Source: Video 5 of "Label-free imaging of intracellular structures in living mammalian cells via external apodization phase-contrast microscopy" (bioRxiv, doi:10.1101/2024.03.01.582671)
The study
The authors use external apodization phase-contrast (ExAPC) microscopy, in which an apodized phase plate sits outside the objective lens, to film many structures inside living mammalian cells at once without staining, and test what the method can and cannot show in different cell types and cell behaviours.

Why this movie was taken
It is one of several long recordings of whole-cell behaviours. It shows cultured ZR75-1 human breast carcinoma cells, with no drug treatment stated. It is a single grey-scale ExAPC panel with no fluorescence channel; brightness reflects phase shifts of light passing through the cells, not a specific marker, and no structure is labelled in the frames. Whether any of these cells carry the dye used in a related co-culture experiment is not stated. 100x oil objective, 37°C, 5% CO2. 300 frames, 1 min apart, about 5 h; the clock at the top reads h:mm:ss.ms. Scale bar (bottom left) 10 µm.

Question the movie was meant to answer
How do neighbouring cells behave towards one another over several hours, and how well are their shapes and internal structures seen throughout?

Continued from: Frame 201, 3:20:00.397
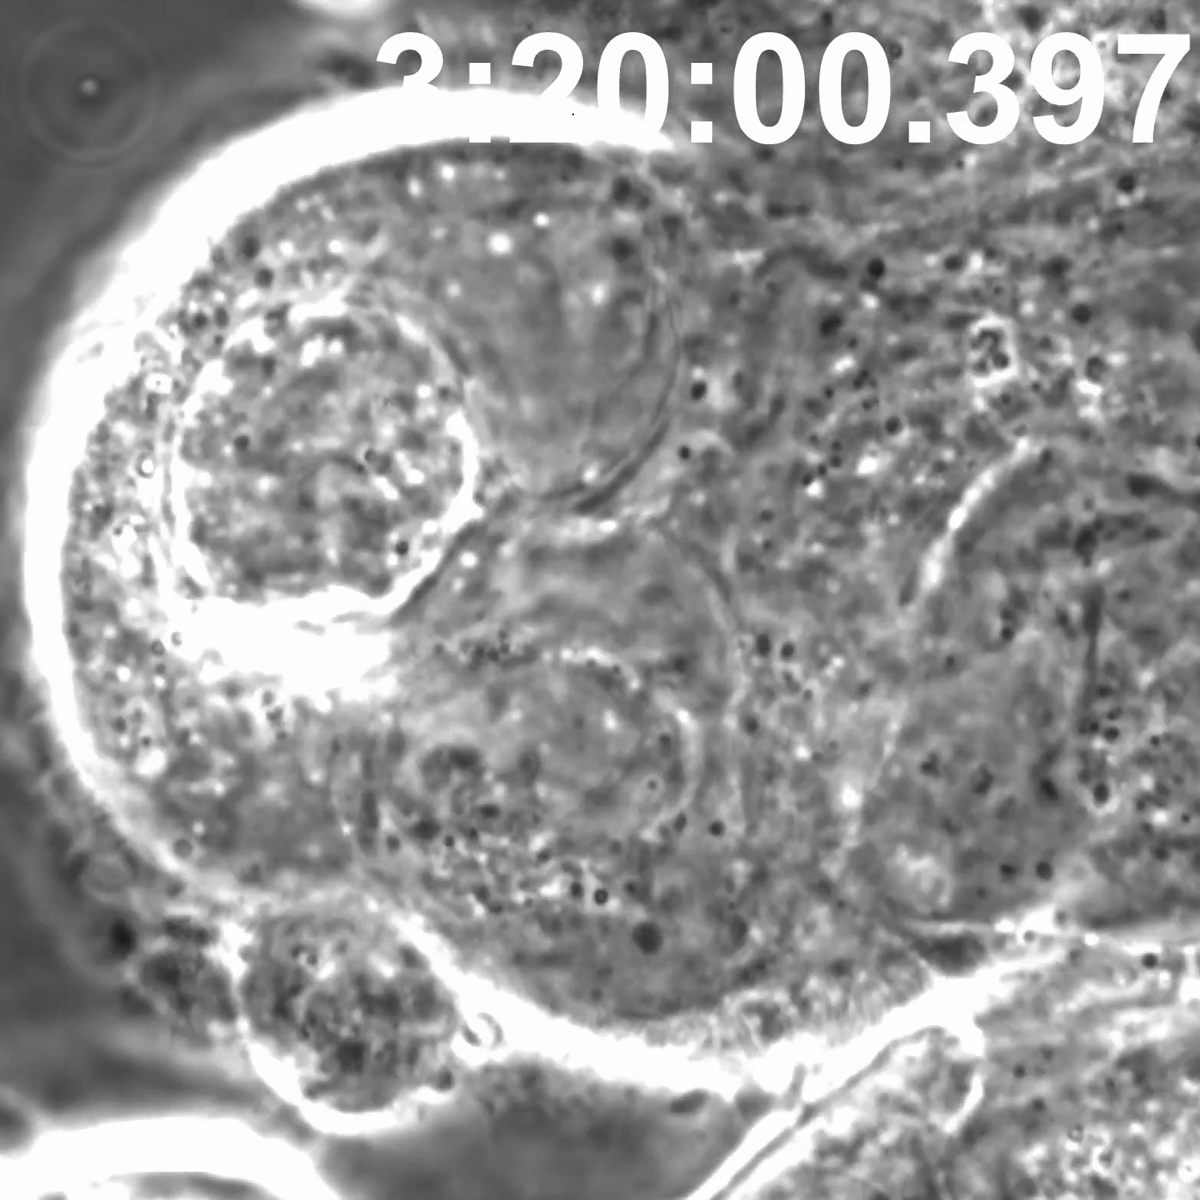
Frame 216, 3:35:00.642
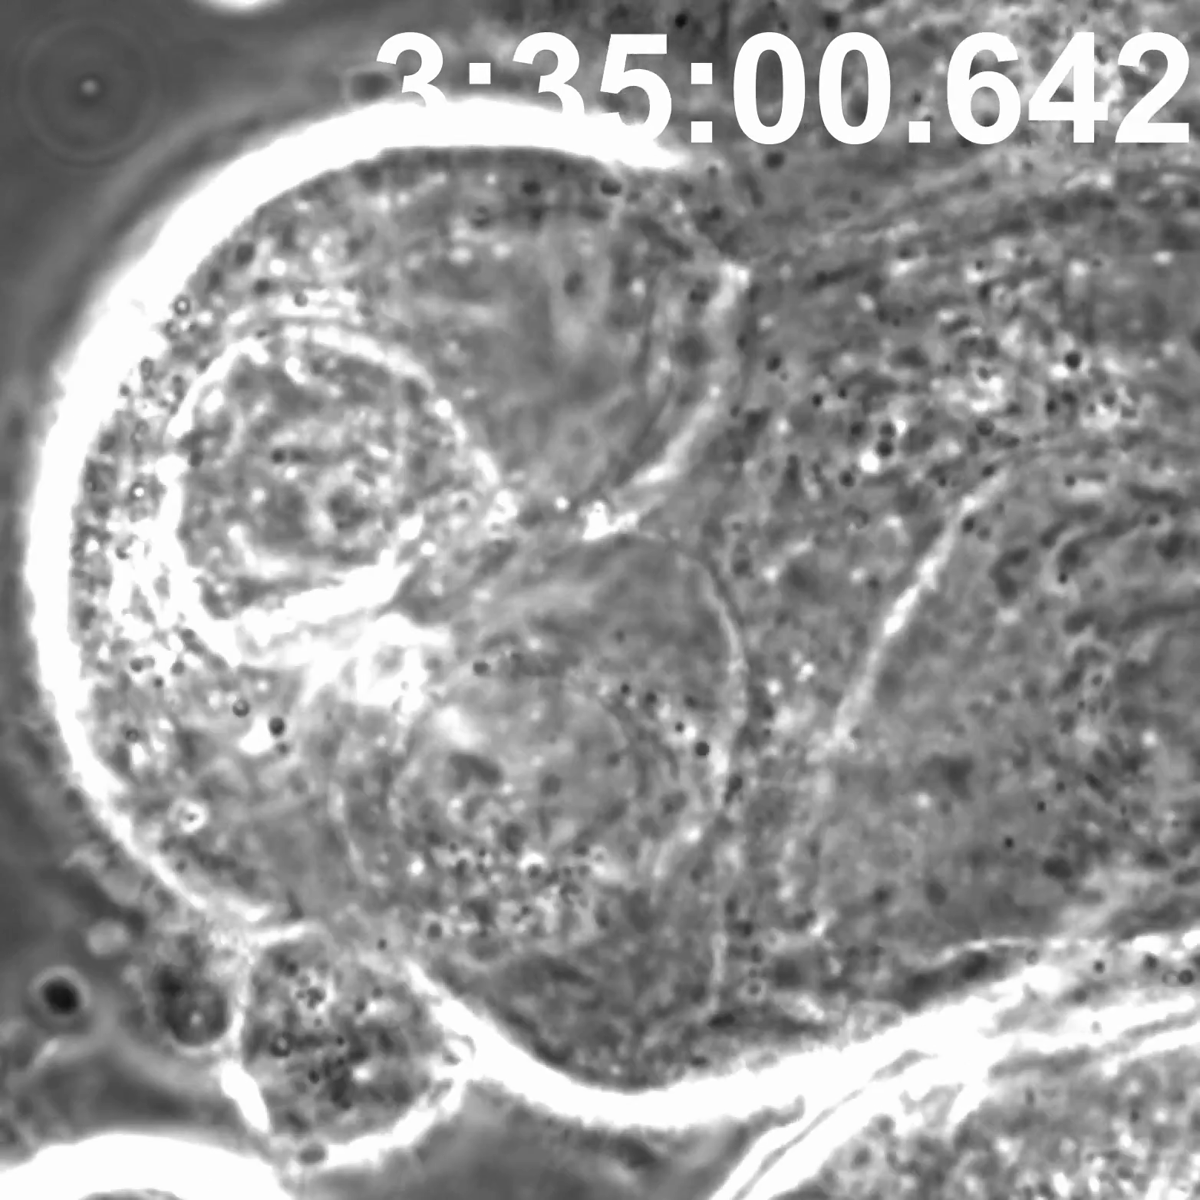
The space around the enclosed-looking body is being remodelled: its lower crescent stops widening, thins from about 3:28 and breaks into a narrow band and an irregular bright patch by 3:35. Separate arcs meanwhile appear along the body's upper side from 3:30. Fluid could be redistributing as the guest shifts inside its vacuole, although tilt or focus could also contribute. This corrects my picture of a steadily enlarging vacuole. The body looks slightly smaller but remains granular, without clear breakdown, so digestion is not supported.

The upper cell and large neighbour now define themselves more sharply. From about 3:30 their border brightens into an arc roughly 11 µm long, suggesting that both edges are steepening under tension, perhaps with a narrow cleft. The central cell's border with the large neighbour also becomes continuous almost to the underside, which bulges outward by about 2 µm. The central cell keeps its interphase-like nucleus and a persistent nucleolus-like body. The large neighbour's inner contact straightens and lengthens, while the granular body outside stays against the island.

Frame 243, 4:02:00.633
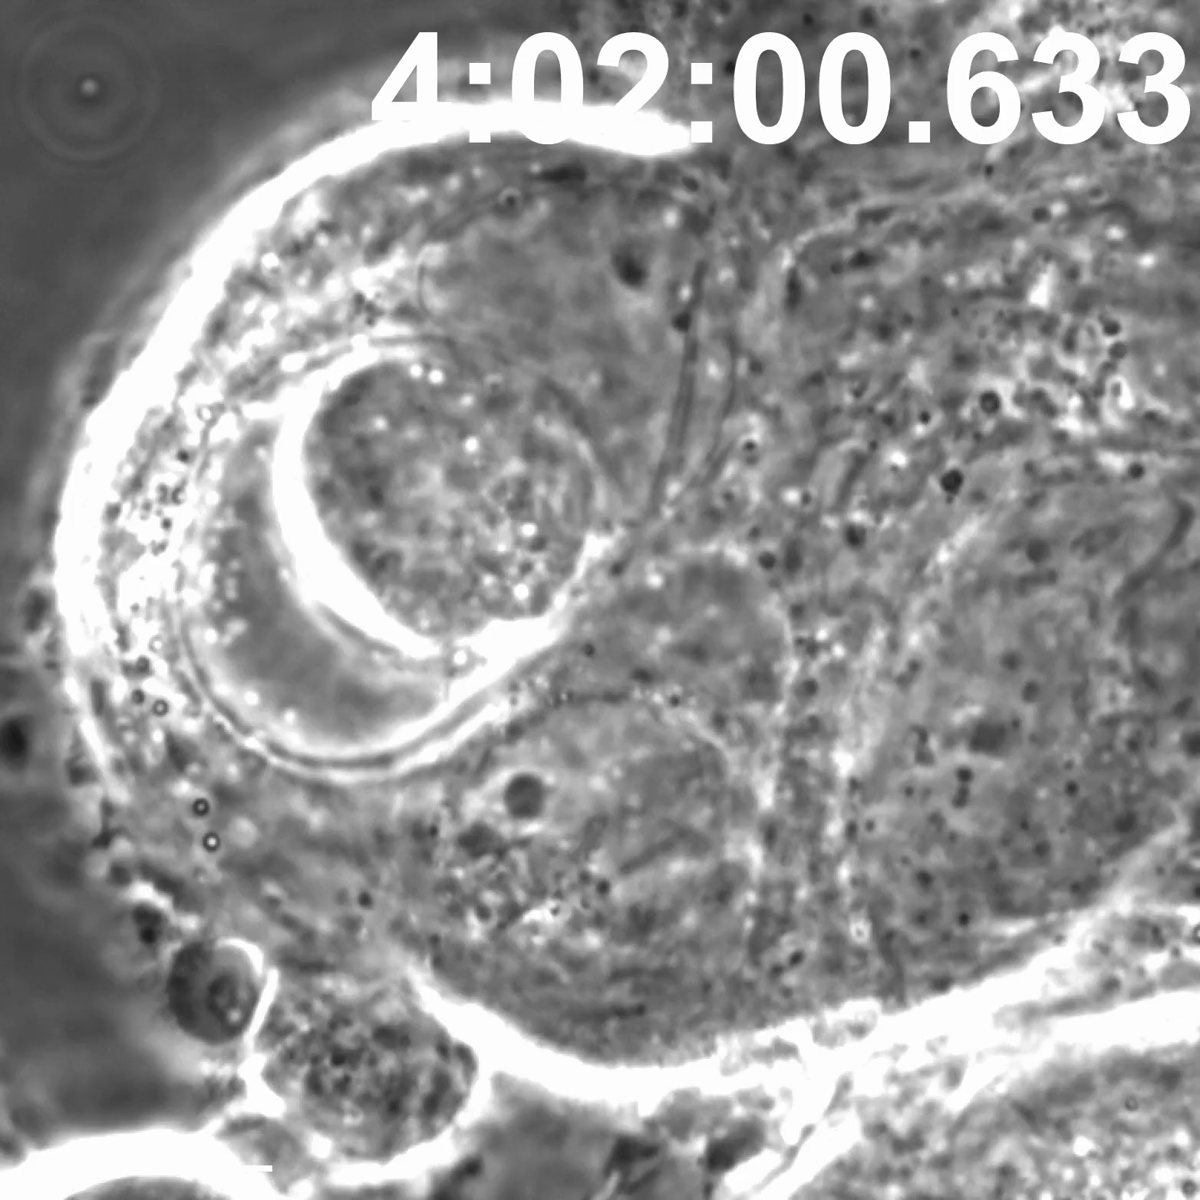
The enclosed-looking body and the space around it are reorganising, which strengthens the cell-in-cell reading. A smooth, granule-poor pocket bordering its lower bright gap is visible from 3:40 and grows slowly until 3:58. At 3:59 a bright gap a few micrometres across flashes open where the upper cell, central cell and large neighbour meet, in line with the seam beneath the body, and is gone a minute later; the space around the guest may therefore not be sealed off from the junction. The pocket then expands abruptly into a crescent about 4 µm deep by 4:02, while the body becomes smoothly rounded and sits about 5 µm further from the host's free margin. That margin itself draws in by 1 to 2 µm in these few minutes, so the whole host changes shape.

The pocket is probably a large bleb from the guest: its interior matches granule-poor cytoplasm rather than the bright clefts between these cells, and the seam behind it resembles the one behind the central cell's earlier lobes. A fluid-filled vacuole is less likely but not excluded, because phase halo affects both. The body remains granular and about 12 µm across, so digestion is unsupported.

The upper cell's border with the large neighbour loses its bright arc and shows fine, nearly parallel ridges, probably membrane folds compressed by the displaced body. The thin fringe that appears beyond the host's edge is left behind as that edge retracts, not evidence of respreading. The central cell retains an interphase-like nucleus with a dense, probable nucleolus.

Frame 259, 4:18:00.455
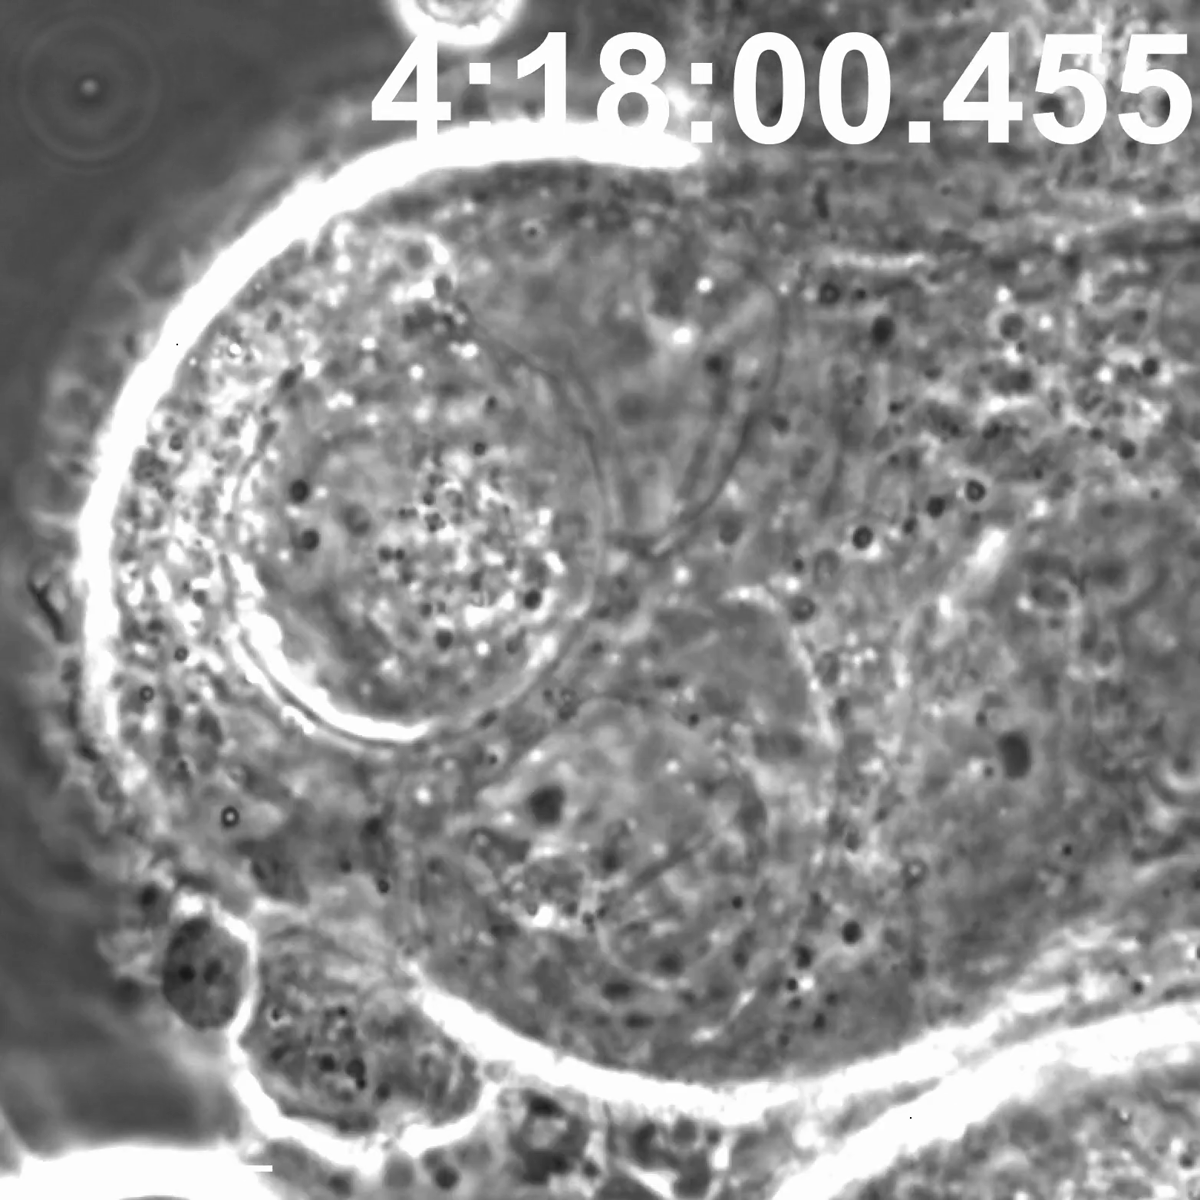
The enclosed-looking body expands into the pocket beside it, restoring a single rounded outline inside the upper cell. The pocket narrows from 4:02 to 4:07 while the bright seam stays intact. By 4:10 the seam is breaking up and the pocket has split into irregular folds, and by 4:13 granular cytoplasm fills most of the space. This resembles the central cell's refilled blebs and favours a guest bleb over a fluid vacuole, although a guest re-expanding into a collapsing vacuole would look similar.

By 4:18 the body spans roughly 14 to 16 µm, with granules clustered centrally and only a thin lower crescent separating it from the host. Its shape change suggests a living, contractile guest, and digestion remains unsupported; a deeply indenting lobe is still possible.

The host's outer flank recedes by up to about 1 µm more and sharpens again, leaving fine projections, probably retraction fibres, so the host is still drawing in. The central cell keeps its interphase-like nucleus.

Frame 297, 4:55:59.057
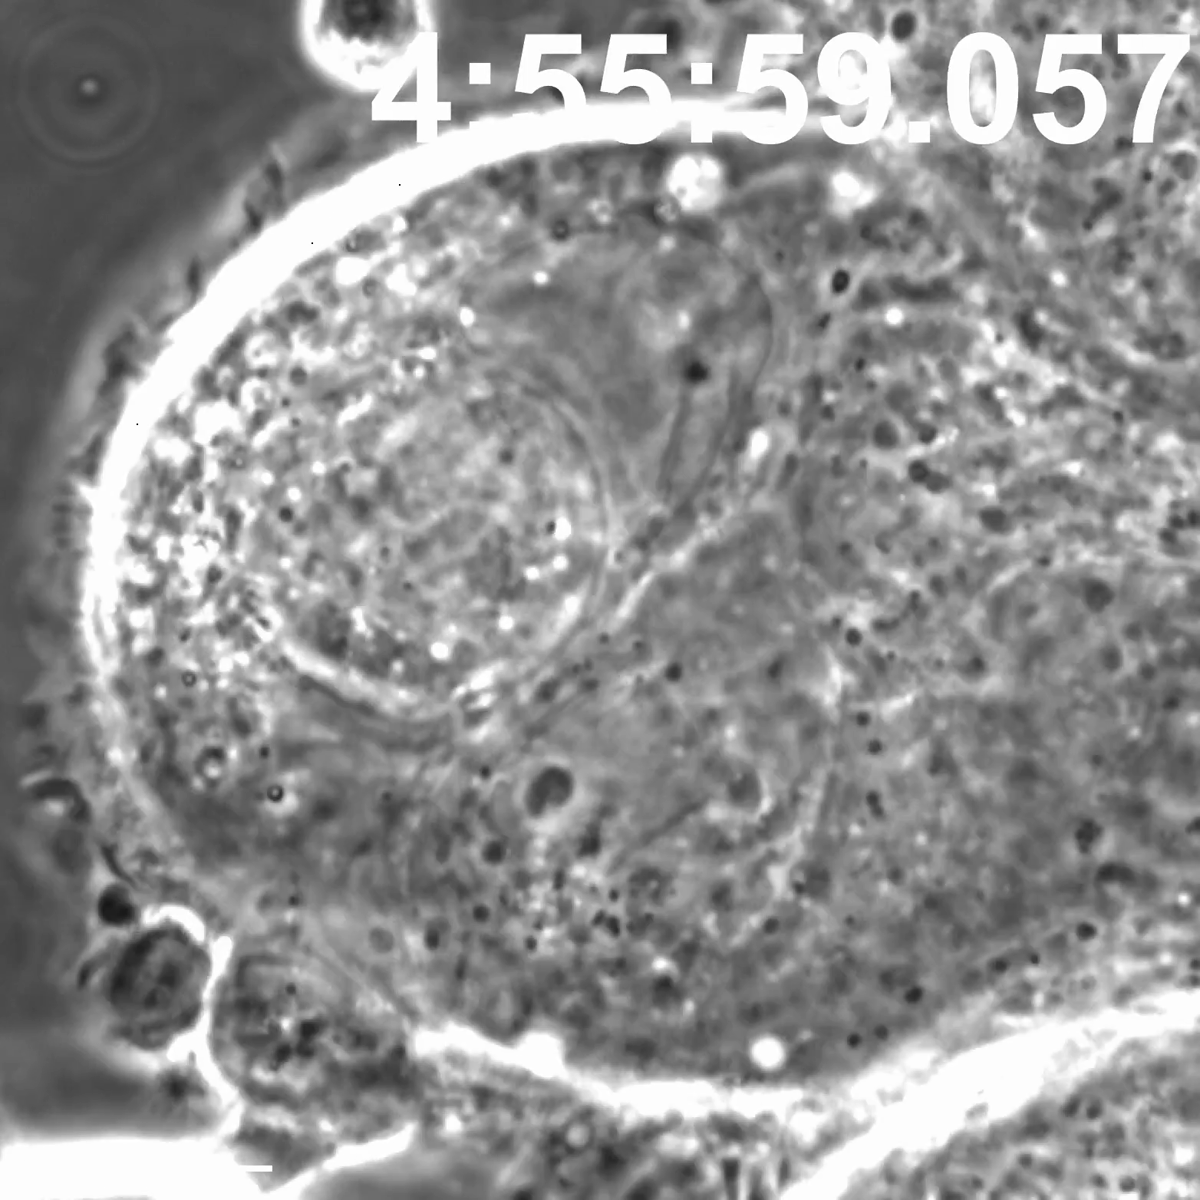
The enclosed-looking body now fills its space inside the upper cell, and no stage of digestion is visible. The bright crescent beneath it is almost gone by 4:24, so the remaining gap has probably closed as guest and host membranes pressed together; only a short segment reopens by 4:53. The body's central granule cluster disperses by 4:31, leaving a finely mottled interior, through organelle redistribution or a focal shift. It keeps a rounded border about 15 µm across, and the host nucleus remains a folded, smooth wedge against it. In MCF7 breast cells a new guest is likewise round, pressed against its vacuole, and beside a crescent-shaped host nucleus, and the first two stages last about 1 and 7 h (PMC5624876), so intactness is expected this early. A live guest fits best, though a deep indenting lobe remains possible.

The central cell's border with the large neighbour forms a nearly continuous outline from 4:31 to 4:50, then fades, probably by tilting, and its nucleolus-like body persists. Small, bright globules appear along the cluster's upper and lower edges after 4:43, probably small blebs or vacuoles. The host's steep edge extends further along its upper margin, but along the lower flank it lengthens only until about 4:31 and then softens as a fringe spreads beyond it, so the host may be flattening there. Outside, the granular body beside the island loses part of its sharp rim and flattens.

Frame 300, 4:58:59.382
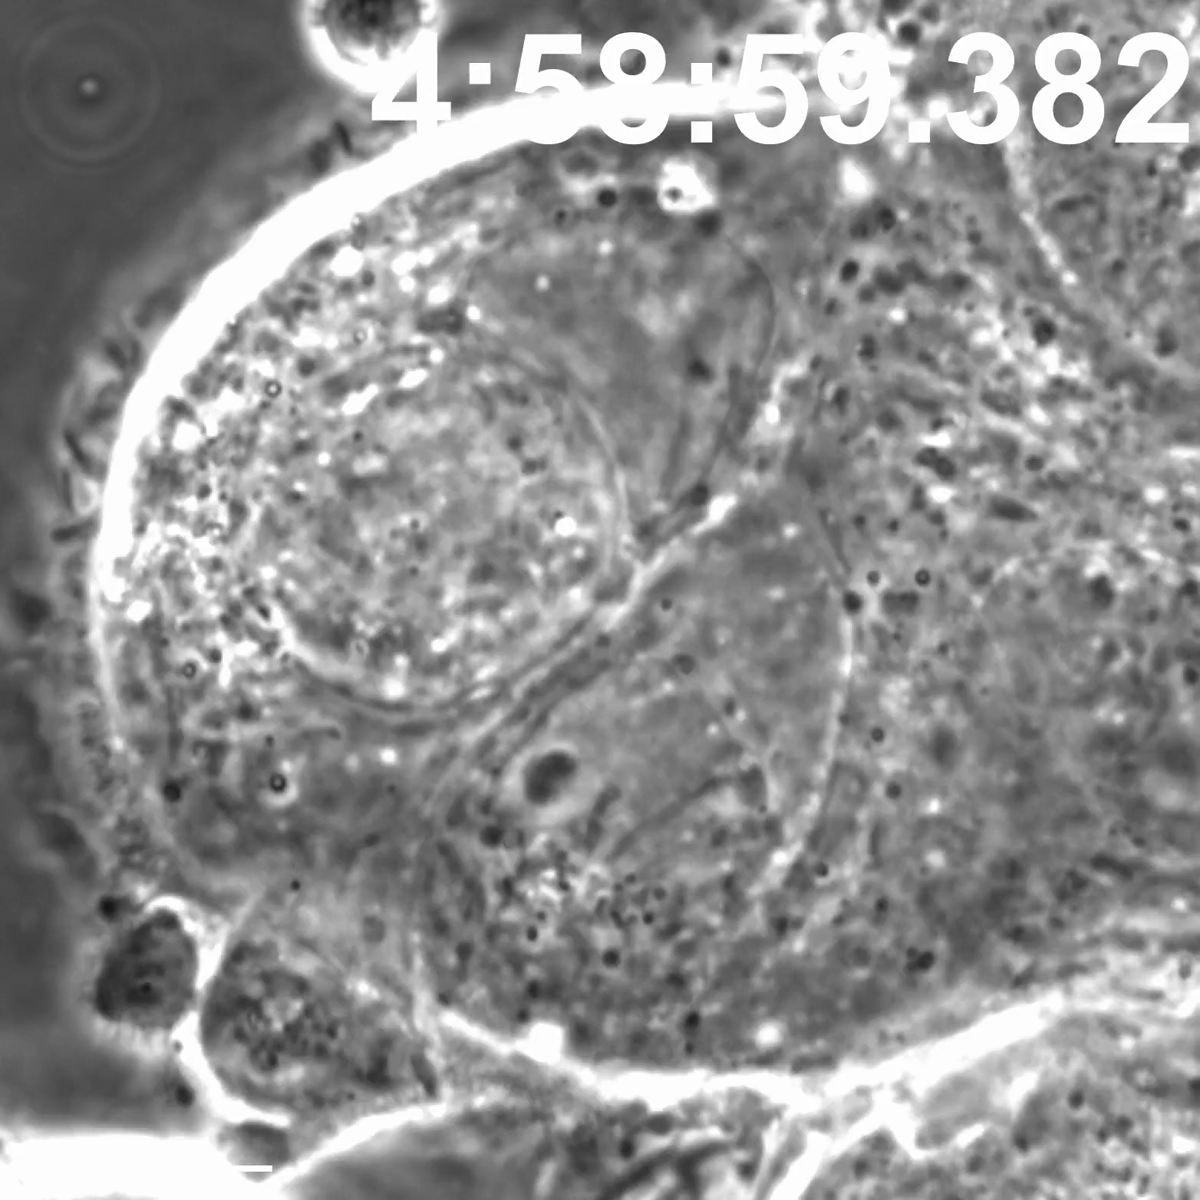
The cells stay packed together as the recording ends, and most activity has moved to the lower cell facing their underside. Its thick, bright edge thins from 4:57, and ruffled cytoplasm occupies part of the gap beneath the large neighbour by 4:59. The smooth, organelle-poor wedge beside the granular body outside the island, already visible some minutes earlier, persists. The host's lower flank also loses a further 3 to 4 µm of its steep edge. Actin-driven respreading could explain both flatter edges, but three minutes cannot separate it from a focal change.

The central cell's border with the large neighbour brightens, fades and returns within minutes, so tilt or focus explains its earlier disappearance and the cells remain separate. The host's lower border and a far contact of the large neighbour also sharpen, perhaps partly for the same reason.

The enclosed-looking body remains granular and about 15 µm across against the wedge-shaped host nucleus, without visible breakdown or escape. The movie therefore supports persistent cell-in-cell residence, but shows neither entry nor the guest's fate. The central cell keeps its nucleolus-like body, so its blebbing led to neither visible division nor death.

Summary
Cortical tension in this ZR75-1 island repeatedly strains contacts that adhesion and crowding then restore; myosin and cadherin were not imaged, so this mechanism is inferred. Cells begin flat and closely packed, then their margins round up by 0:32 and separate from the cells below by 1:06. From 1:24 the central cell blebs: smooth, organelle-poor lobes inflate and retract within minutes, while its contacts open and it is partly squeezed out by 1:42. The process then reverses. Granular cytoplasm closes the gap by 1:59, large blebs subside by 2:35, and the cluster is tightly apposed by 2:53. Meanwhile, the upper cell's probable nucleus folds around a granule-rich zone by 1:49; a bright streak marks that zone's edge by 1:59, and it becomes a bordered body by 2:11 with a nearly complete ring by 2:20 and again at 3:20, above a widening gap. The gap is then remodelled: between 3:59 and 4:02 a pocket expands abruptly as the host's free margin retracts by 1 to 2 µm, and it refills by 4:13. The body ends about 15 µm across against a wedge-shaped host nucleus. No entry, digestion, escape or division is seen.

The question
The movie answers the question partly. The paper's legend presents this recording as entosis, and a persistent cell-in-cell arrangement is indeed the best reading of 3:20 and 4:58. Its formation is not shown, however, one focal plane cannot exclude a deeply indenting lobe, and a gap that flashed open at the cell corner at 3:59 suggests the guest's space may not be fully sealed. Neighbours also repeatedly lose contact and press together again: compare the intact island at 0:00, the notch at 1:06, the blebbing cell at 1:48 and the closed cluster at 3:20 and 4:58.

Free margins, blebs, granules and some nuclear envelopes remain well resolved. Steep edges are masked by halo, borders and nuclei fade with tilt or focus, and overlap around 1:48–2:13 makes cell identities less certain. Chromosomes are faint even in the authors' dividing HeLa cell, so early mitotic rounding is argued against mainly by the lack of any cleavage; this matters because mitotic rounding can trigger entosis (PMC5505699). Restored junctions and organelle identities cannot be established.

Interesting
1. The enclosed body may be a living guest that blebs inside its host. The pocket that expanded by 4:02 resembled granule-poor cytoplasm more than an open cleft and refilled with granules by 4:13, but a collapsing vacuole could look similar. Confidence is moderate for enclosure and low to moderate for blebbing. Two-colour membrane labels, three-dimensional imaging and LAMP1 would test it. In MCF7 cells degradation takes many hours and 4 of 13 guests escaped (PMC5624876), so longer filming is needed to learn this guest's fate.

2. The central cell appears to reverse a partial extrusion, so intense blebbing need not commit a cell to death or shedding. Entotic invaders also bleb on a cycle of about 2 min (PMC4091095), so a failed invasion is another possibility. Confidence is high for blebbing, moderate for reversal because cells overlap. E-cadherin and myosin reporters, a caspase sensor and ROCK inhibition would separate lost adhesion, contractility and apoptosis.

3. The upper cell's probable nucleus changes from an oval (1:06) to two lobes around a fold (1:49), before the body's border is visible, and ends as a folded wedge beside the body (4:58). The guest may therefore have been pressing on it, out of focus, before it could be recognised. Confidence is moderate for deformation, low for cause. Lamin and DNA imaging, comparing hosts with guest-free neighbours, would test this and reveal any envelope rupture.

